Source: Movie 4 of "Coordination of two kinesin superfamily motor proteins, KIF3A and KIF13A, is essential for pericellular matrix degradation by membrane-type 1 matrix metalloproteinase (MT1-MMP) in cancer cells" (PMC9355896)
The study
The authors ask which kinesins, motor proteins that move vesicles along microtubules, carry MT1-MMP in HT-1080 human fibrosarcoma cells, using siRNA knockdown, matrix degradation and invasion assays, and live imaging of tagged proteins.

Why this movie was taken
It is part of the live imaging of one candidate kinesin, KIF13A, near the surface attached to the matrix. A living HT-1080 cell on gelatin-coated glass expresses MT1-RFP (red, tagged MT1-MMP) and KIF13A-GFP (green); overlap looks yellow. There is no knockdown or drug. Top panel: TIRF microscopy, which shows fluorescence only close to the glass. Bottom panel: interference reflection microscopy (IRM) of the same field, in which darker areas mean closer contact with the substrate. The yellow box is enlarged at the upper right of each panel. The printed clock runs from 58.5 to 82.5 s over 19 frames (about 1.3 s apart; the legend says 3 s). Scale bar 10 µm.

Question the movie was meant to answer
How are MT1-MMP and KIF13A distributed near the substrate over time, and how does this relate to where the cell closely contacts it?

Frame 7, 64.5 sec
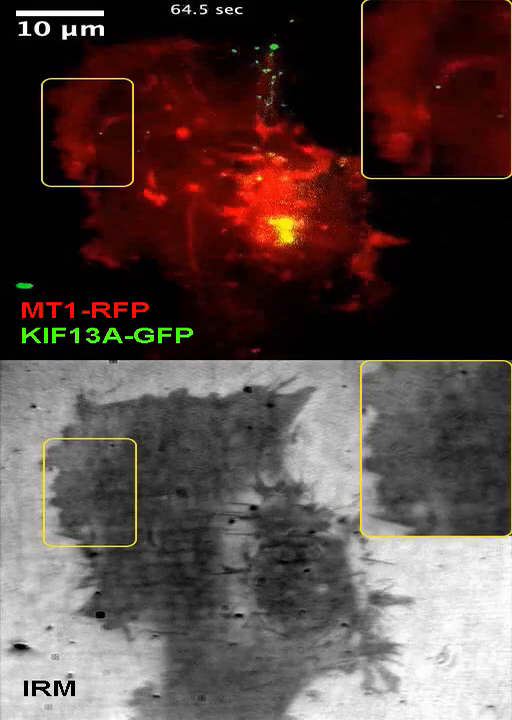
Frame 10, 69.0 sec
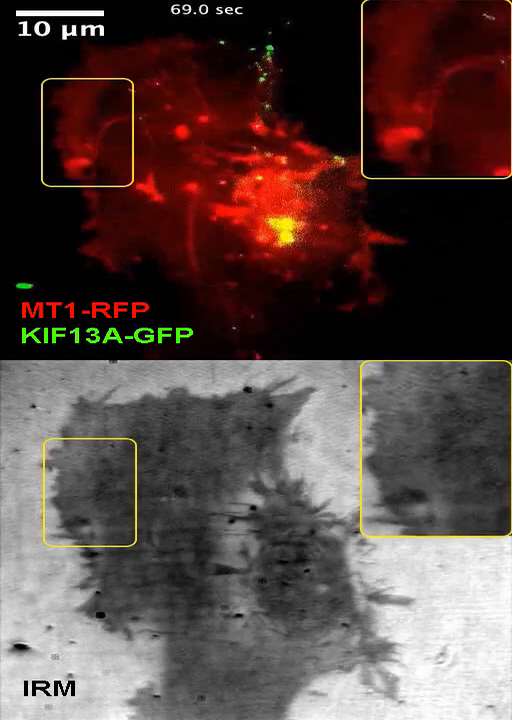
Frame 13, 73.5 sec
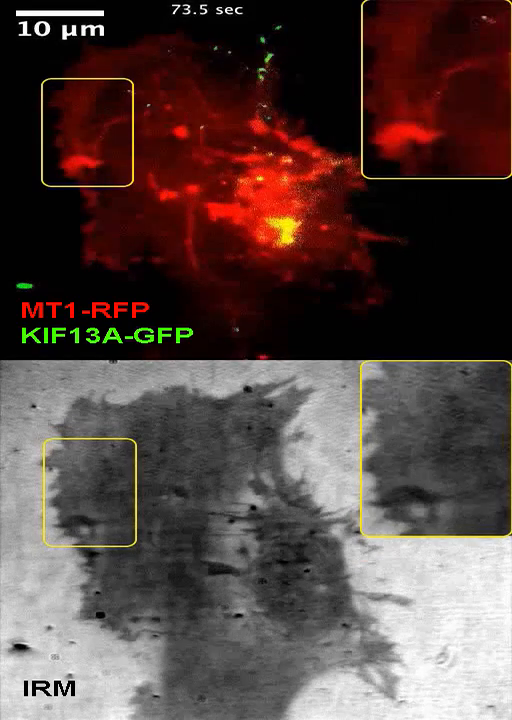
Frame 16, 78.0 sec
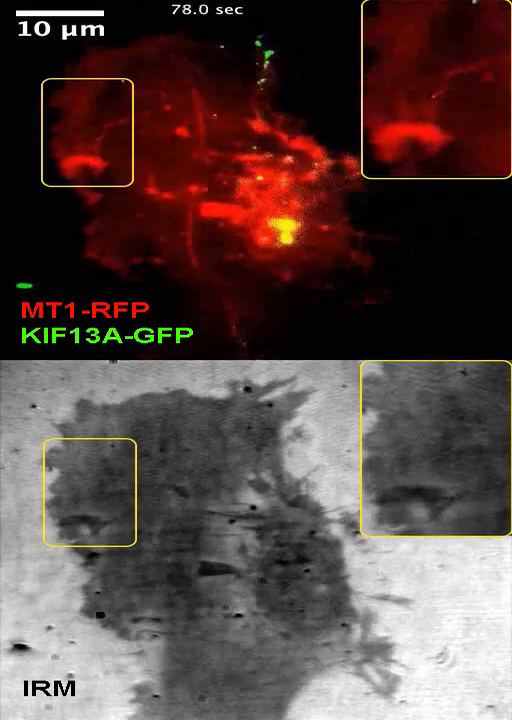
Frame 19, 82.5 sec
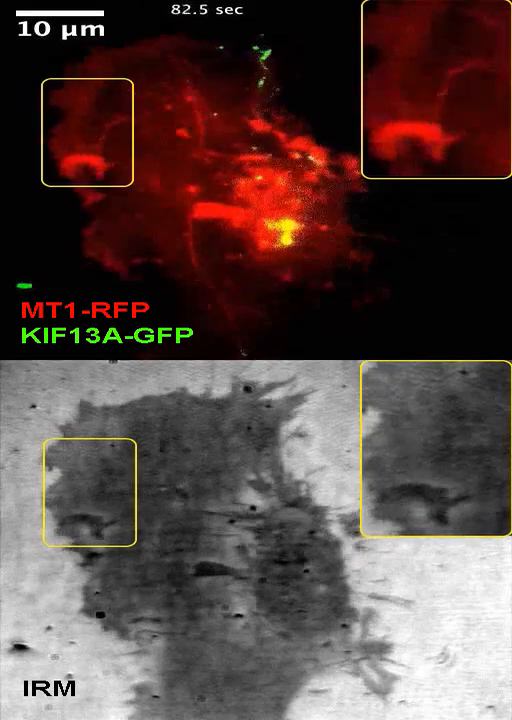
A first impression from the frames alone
An MT1-MMP tubule outlives the visible KIF13A at its tip and runs to the new arch. KIF13A leads the tubule until 66 s and is not seen at that tip at 67.5 s, yet the MT1-MMP line lengthens, meets the arch shoulder in projection and lasts to the end. Weak KIF13A reappears only partway along it from 70.5 s. Membrane tubes usually retract or break when unsupported, so something else may hold this one: another motor, undetected KIF13A, or attachment to the ventral membrane. Tubular connections between MT1-MMP endosomes and plasma membrane have been proposed in other invasive cells, so a stable tube meeting a growing contact is worth testing as continuous delivery, even though no fusion is seen. The patch began before arrival, so the tubule did not initiate it.

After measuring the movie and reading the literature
Enzyme-carrying tube stays after motor signal fades
In one cancer cell, one thin membrane tube carrying a matrix-cutting enzyme grew to the edge of a forming contact with its motor protein at the tip, and stayed visible for about 15 s after the motor signal at the tip dropped below detection, although a motor spot was still seen further back on the tube.

The decisive tests cannot be run on this movie: there is no microtubule label, no fusion reporter, no depth measurement and no motor disruption. What follows concerns one tubule in one cell.

A KIF13A-GFP spot moves ahead of an MT1-RFP line, from (445,75) at 63 s to (438,87) at 64.5 s and (426,113) at 66 s in inset pixels, about 1.4 µm/s in the last step by my estimate. From 67.5 s to the end no green passes threshold at the tip, while the red line is still traceable at 82.5 s and ends, in projection, at the arch shoulder.

Several measurements go against the first reader's wording. The motor had already reached y=113 at 66 s, almost where the late line ends, so growth without KIF13A is not shown. Line and lower segment are not securely continuous in frames 9-10, where ridge rows are missing and the lower rows follow the lamella patch edge; continuity is clear only from frame 17. KIF13A also stays on the tubule, in frames 11 and 13-19, at 79-85 units in three frames against 69-130 for the lead spot, and it disappears in frame 12 between two detections. Near the arch, background of 8-17 units could hide a dim tip motor.

Other tubules give a mixed picture. A second one in this cell falls from 100-110 to about 20 units and remains, but weak green lies near its end at 79.5-82.5 s, so its motor may not have left. None of four other movies repeats the event: the best-followed tubule in movie 3 keeps its green tip. Three MT1-RFP tubules in the control cell extend without KIF13A-GFP, so a tagged motor is not needed for a visible tubule. The single saturated knockdown cell tests nothing.

The best reading is a carrier tubule whose tip cluster dispersed at the cell margin while remaining motors held it. This mechanism is inferred. Delivery to the contact is untested: arch growth began before arrival, although its largest step coincides with arrival in a window that includes the lamella patch, and IRM shows darkening from the arch body.

The nearest paper opened is the source itself, whose text and Fig. 5f report tubular MT1-RFP pointing to this growing membrane. A review opened describes KIF13A tubules that seem stabilised by overexpression. What remains new is small: persistence for about 15 s after tip KIF13A falls below detection, in one event. Older work on tubular MT1-MMP delivery could not be opened.

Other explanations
1. The tubule end is attached to, or fused with, the ventral membrane at the arch and feeds it MT1-MMP. For: it ends at the shoulder in projection, and the largest step in patch area (368 to 718 px) coincides with arrival at 66 s. Against: growth began before, IRM darkens from the arch body, RFP is not a fusion reporter, and the area window includes the lamella patch. Untested. Probability 0.12.
2. Another motor takes over the tip. Nothing here tests it. Probability 0.08.
3. The lower segment is the edge of a lamella fold or patch, not tubule. For: ridge gaps at y=90 (frame 9) and y=86 (frame 10), and ridge positions at the patch edge x 421-430 through frame 16. Against: by frames 17-19 it is a separate line continuous with the tubule. Probability 0.15 for the whole segment; part of the apparent elongation very likely has this cause.
4. Tip KIF13A always present but undetected. For: frame 12 dropout of a spot seen before and after; arch background 8-17 could hide a dim spot. Against: 11 frames in a row below threshold after values of 34-130. Probability 0.05 as sole cause.

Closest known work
Nearest: PMC9355896 (source, opened). It reports and shows this tubule pointing to this growing contact. Left as new: only that tip KIF13A falls below detection while the tubule stays, in one event.
PMC9081326 (KIF13A review, opened): KIF13A makes and elongates recycling-endosome tubules, its overexpression seems to stabilise long ones, and annexin-A2 may stabilise or cut them. Same motor and structure; no MT1-MMP contact.
PMC6599030 (WDFY2, opened): actin-stabilised endosomal tubules controlling VAMP3-dependent secretion of MT1-MMP. Same cargo; no KIF13A or contact imaging.
PMC7199855 (GRAF2/WDR44, opened): proteins of tubular endosomes needed for MMP14 export. No lasting tube to a contact.
Abstract only: PMC7710357 and PMC10494930, other kinesins on secretory vesicles or MT1-MMP; PMC7090928, motor-independent membrane remodelling by dynamic microtubules.
Papers on WASH/exocyst and ARF6-JIP3/4 tubular delivery of MT1-MMP are recalled from memory; two guessed ids were not available and searches did not find them, so prior report of tubular connections was not checked.

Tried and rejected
1. Elongation after motor loss: rejected as stated (motor at y=113 by 66 s; late line ends at about y=114-118).
2. Red bleed-through as the source of the 'returned' green: unlikely in frames 11 and 13-16 (36-85, against 8-17 on the much brighter arch), but the values of 18-19 in frames 17-19 are close to the arch maximum of 13-17, so those are marginal.
3. Tip loss as single-frame noise: rejected for 11 frames together, accepted for single frames.
4. Automatic ridge-top tracking of the second tubule failed: it locked on to a line near y=79 already present. Its persistence and thickening rest on images only.
5. Arch growth before against after arrival: cannot show cause because the window includes the lamella patch.
6. Knockdown against control: one cell each, saturated; no conclusion.

